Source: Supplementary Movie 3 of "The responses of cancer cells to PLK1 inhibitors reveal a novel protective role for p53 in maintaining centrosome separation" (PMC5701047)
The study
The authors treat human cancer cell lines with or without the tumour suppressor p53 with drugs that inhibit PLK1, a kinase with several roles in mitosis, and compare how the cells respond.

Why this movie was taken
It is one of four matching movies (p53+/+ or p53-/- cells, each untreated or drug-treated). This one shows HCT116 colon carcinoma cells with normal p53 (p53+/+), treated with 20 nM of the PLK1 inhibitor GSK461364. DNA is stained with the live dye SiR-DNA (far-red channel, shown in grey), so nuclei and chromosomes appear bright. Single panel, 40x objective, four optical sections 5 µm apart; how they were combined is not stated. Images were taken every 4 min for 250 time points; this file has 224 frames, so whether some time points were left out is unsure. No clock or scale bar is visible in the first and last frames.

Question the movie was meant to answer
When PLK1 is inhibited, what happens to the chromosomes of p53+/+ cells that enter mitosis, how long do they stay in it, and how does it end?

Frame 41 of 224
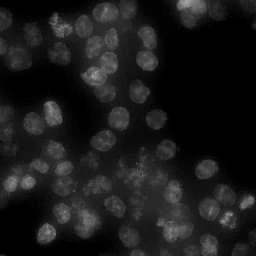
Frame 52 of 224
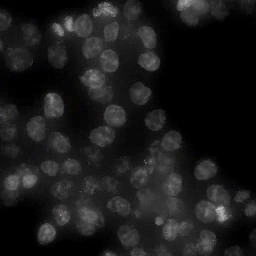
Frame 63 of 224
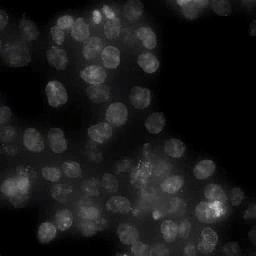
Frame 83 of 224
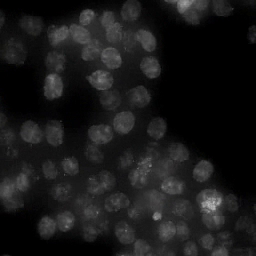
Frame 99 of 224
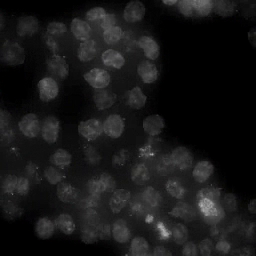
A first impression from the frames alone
A cell makes a metaphase plate, loses it, then stays condensed for about 12 h without anaphase, slippage or clear death. Seen: ring by frame 39, narrow plate by 45, loosened cluster by 63, then a granular mass that keeps changing shape to the last frame. Known: PLK1 supports kinetochore-microtubule attachment, and long metaphase arrest can itself loosen sister cohesion. Inference: building a bipolar spindle survives 20 nM inhibitor, but keeping chromosomes aligned does not. Plate rotation cannot explain the duration. The notes already describe this cell. What stands out is the order of events (bipolar first, collapse later) and the length of the arrest in a p53-proficient cell.

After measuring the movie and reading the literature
Cell aligns its chromosomes, then cannot keep them aligned
With the mitotic kinase PLK1 partly blocked, one p53-positive cancer cell lined up its chromosomes within half an hour, lost the line-up soon afterwards and stayed condensed for at least about 7.7 hours, a picture already known from other cells with PLK1 blocked.

The tests that would settle the cause cannot be run on these files: no spindle, kinetochore or cyclin marker was imaged, and depth is lost. What follows concerns DNA shape only.

PLK1 helps separate centrosomes and helps chromosomes stay attached to the spindle. The cell at lower right enters mitosis at about frame 37, forms a ring, and has a narrow plate at frames 41-48. The plate thickens from about frame 50 and is irregular by about 66-72. Its width-to-length ratio rises from 0.39 to 0.83 and it is never thin again from frame 58 to 204; a neighbour measured the same way stays thin until it divides. A face-on plate is a real hazard here but does not explain so long an irregular outline.

The length needs a limit. At frames 152-170 the mass loses about 40% of its peak brightness while field texture is steady, then becomes round and later long. Its brightness lies between an arrested cell and an exit product. Secure arrest is about 7.7 h; the other 4.8 h could be arrest, slippage, slow death or a change of height.

Of nine mitoses followed in close-up in this movie, three lost a plate without anaphase, one was prolonged without a clear plate, and five reached anaphase, one of them after visible loosening. Two of the three were followed for under about 3 h. At least five cells of the treated p53-null movie look alike, total uncounted. One untreated p53-null cell also lost its plate, after about 2.5 h and late in its movie. So the event is specific neither to p53-positive cells nor, strictly, to drug. The target differs in collapsing within about 25-35 min, early, while neighbours divide.

The likeliest reading, about 65%, is metaphase collapse under partial PLK1 inhibition. Bipolarity and mechanism are inferred. Cohesion fatigue and light or dye damage remain possible.

The paper plots long arrests in p53-positive cells (Fig 6B) and success rates, and attributes arrest to unseparated centrosomes (Fig 7B). The passages read do not describe collapse. I did not open Fig 5 or Suppl Figs 5-6 as images.

The phenomenon is published: PLK1-inhibited RPE1 cells align, then collapse (PMC6599003), and scattering after extended metaphase was described earlier (PMC3149067). The finding is real in its first half, limited in its second, and known. A blinded count across both genotypes and controls would be the useful next step.

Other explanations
1. Cohesion fatigue after long metaphase (about 15% as first cause; may contribute later). For: PMC3149067 reports scattering and long persistence after five ways of extending metaphase. Against: the target loosens after only about 6-9 frames of plate (25-35 min); the untreated Movie 2 cell held its plate for about 40 frames (about 2.5 h), thickened, was thin again in half of frames 186-193, then loosened, which fits fatigue better than the target does.
2. Light or SiR-DNA damage (about 15%). For: the untreated late arrest; PMC10509460 shows dose- and light-dependent SiR-DNA effects; PMC5962532 and PMC10620154, abstracts only. Against: the target enters early (frame 37) while neighbours divide at frames 47 and 75; PMC10509460 describes normal congression with anaphase bridges.
3. Intact plate turned face-on (about 3%). For: a Movie 4 disc at frames 108-120 enters anaphase at 124. Against: 0 thin frames from 58 to 204; irregular outline.
4. Tracking swap or overlap (about 2%). For: dim nuclei overlap it from about frames 60 and 126. Against: continuous in the frames viewed.
5. Slippage at about 153-165: not a rival for the collapse, but about 45% likely against the claimed lack of exit. For: dimming. Against: granules persist and no smooth nucleus forms. A change of this cell's height is also possible.

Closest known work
Nearest: PMC6599003 (passages opened). Same: PLK1 inhibition lets cells align and then lose alignment, seen with SiR-DNA; HCT116 tested in that study for centromere threads (69%). Differs: BI2536, RPE1 for the quantified live imaging. What is left as new: only that it is visible with low-dose GSK461364 in HCT116 live imaging, an ordinary extension. PMC3149067 (passages opened): scattering with long mitotic persistence after five other perturbations; different trigger. PMC7803464 (passages opened): Plk1-astrin binding helps maintain the plate in MG132-held cells; different test. PMC10509460 (passages opened): SiR-DNA plus light gives anaphase bridges with normal congression. PMC6816413, PMC5962532, PMC10620154: abstracts only.

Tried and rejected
Texture index to tell mitotic from slipped chromatin: rejected, it did not separate arrested cells (0.105-0.140), an exit product (0.121) and an interphase nucleus (0.167). Automatic long-track detection: rejected, it mostly picked up interphase nuclei, so no automatic count exists. Field-wide refocus at frame 153: not supported by steady texture, but a height shift of this cell alone is open. Movie 1's long bright object as an arrested control: rejected, looks pyknotic. Cell at frames 125-184 of Movie 3 as a repeat: dropped, no clear plate. The Movie 2 fit failed at first and was repeated.

